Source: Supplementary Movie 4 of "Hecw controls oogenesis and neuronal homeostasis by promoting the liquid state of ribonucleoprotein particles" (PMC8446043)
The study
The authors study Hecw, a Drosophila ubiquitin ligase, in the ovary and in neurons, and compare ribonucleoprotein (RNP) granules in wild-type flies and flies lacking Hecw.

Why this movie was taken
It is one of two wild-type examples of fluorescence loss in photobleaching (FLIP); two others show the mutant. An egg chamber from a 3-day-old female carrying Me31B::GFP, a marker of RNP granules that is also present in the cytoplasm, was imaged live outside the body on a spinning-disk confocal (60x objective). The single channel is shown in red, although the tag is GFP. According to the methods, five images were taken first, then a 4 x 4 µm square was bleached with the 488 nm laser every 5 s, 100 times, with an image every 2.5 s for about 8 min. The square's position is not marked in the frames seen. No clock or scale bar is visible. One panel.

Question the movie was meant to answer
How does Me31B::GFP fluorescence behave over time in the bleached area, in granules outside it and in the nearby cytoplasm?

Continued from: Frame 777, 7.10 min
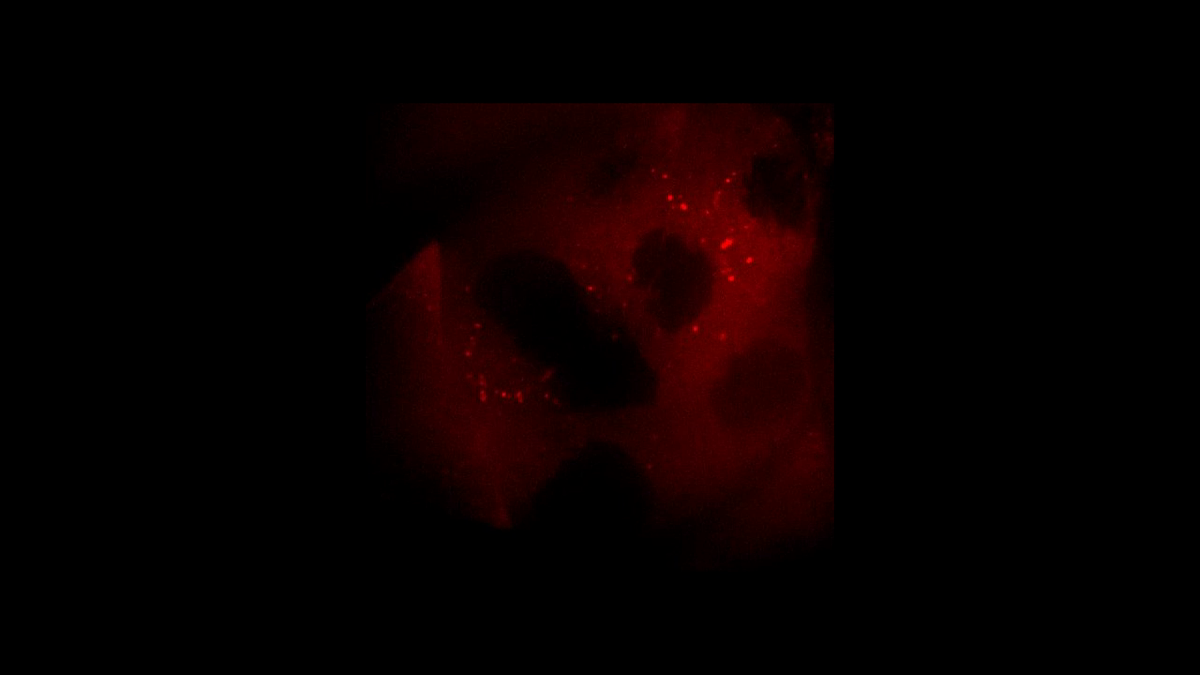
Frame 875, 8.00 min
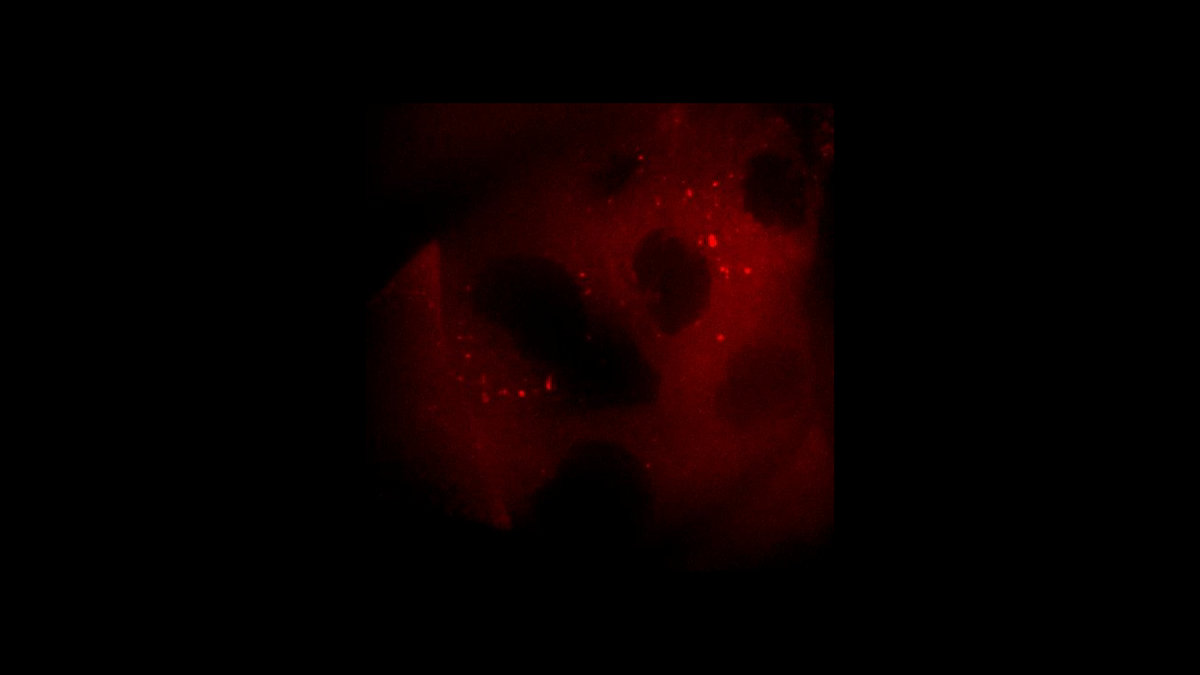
Near the end of the bleaching series, the two Me31B pools still behave differently. The diffuse pool around the first nucleus remains drained, with no obvious further spread, while many granules outside the dark zone keep their Me31B::GFP.

The near-nucleus member of the far-flank chain, a faint streak at 7.10 min, reappears as a bright elongated body at 8.00 min over dim cytoplasm. Refilling from that cytoplasm is unlikely, so the earlier dimming was probably defocus or movement rather than exchange, unless this is a different granule. A second granule also appears by 7.85 min at the drained border facing the second nucleus, probably carried in with its Me31B still bound.

In the second nurse cell, the two-lobed body nearly vanishes at 7.41 min, then a compact bright body is present by 7.70 min and is elongated again at 8.00 min. Refocusing, or regrouping of adherent granules, explains this better than dissolution and reassembly. Overall, Me31B probably exchanges slowly in many granules, but the plane's instability prevents a rate estimate by eye.

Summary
Nurse cells hold Me31B, a helicase that helps repress maternal mRNAs, in diffuse cytoplasm and in RNP granules gathered around their nuclei. At 0.00 min both pools are bright. The first pulse, at 0.20 min, halves the signal in a patch beside the first nucleus; the patch refills only slightly between pulses and widens as mobile Me31B passes through the square. The area below half its starting signal, nucleus included, grows nearly six-fold from 1 to 6 min and then stops, while its outer edges keep their place from about 2 min and steepen. The first nucleus dims to about a sixth by 6.08 min, so cytoplasm above and below it has probably drained as well. The second nurse cell's cytoplasm stays bright to 8.00 min. Mobile Me31B is thus drained locally, within a region whose edge probably restricts exchange. Outside it, granules travel, cluster and separate, and many stay bright. The optical section shifts: granules between patch and nucleus vanish at 2.4 to 2.8 min as others appear beside the second nucleus, and another nucleus comes into view from about 6 min. Appearance and loss therefore do not directly report assembly or exchange.

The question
Partly answered. In the bleached area, diffuse Me31B::GFP falls to about 40% by 0.37 min and to near zero by 6.08 min. Cytoplasm just beyond the drained zone's edge loses about a third by 8.00 min, distant cytoplasm about 15%, part of which may be imaging loss. Granules outside mostly persist. Those between patch and nucleus lose about a fifth of their signal in 2 min, while cytoplasm beside them loses about half; their later loss coincides with a probable plane shift. A granule at the drained edge dims by about a third near 4.5 min but remains visible. The far-flank chain ends within roughly a fifth of its starting signal although its surrounding cytoplasm dims by about a third, which supports slow exchange, but not strongly, because that cytoplasm never fully drained. Bleaching of whole Me31B bodies in oocytes likewise gave little recovery [PMC8555633]. Exchange, direct bleaching and focus changes still need to be separated with volume tracking and an unbleached control.

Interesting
The drained zone's outer edges stay in place from about 2 to 8 min and become steeper as the inside empties, whereas free diffusion would give a smooth, advancing gradient. A nurse-cell membrane could confine exchange, with ring canals as slower routes. Moderate confidence; a membrane and ring-canal marker, with bleaching on either side of the edge, would test it.

Granules beside the second nucleus join, stretch and separate (3.53 to 5.07 min) without settling into one sphere. They may adhere as gel-like units; Me31B bodies in mature oocytes are viscous and coalesce slowly [PMC8555633]. Low to moderate confidence, because overlap in depth can mimic this; fast volume imaging and half-granule bleaching would help.

The chain on the first nucleus's far flank broadly keeps its arrangement, most clearly after about 2.5 min, while granules around the second nucleus reshuffle. Local tethering or differences in flow and motor transport could explain this; in other work, dynein-driven microtubule gliding moves nurse-cell cytoplasm in bulk [PMC8896832]. Low to moderate confidence, since individual granules may be replaced; track them in volume with labelled microtubules, before and after microtubule depolymerization.

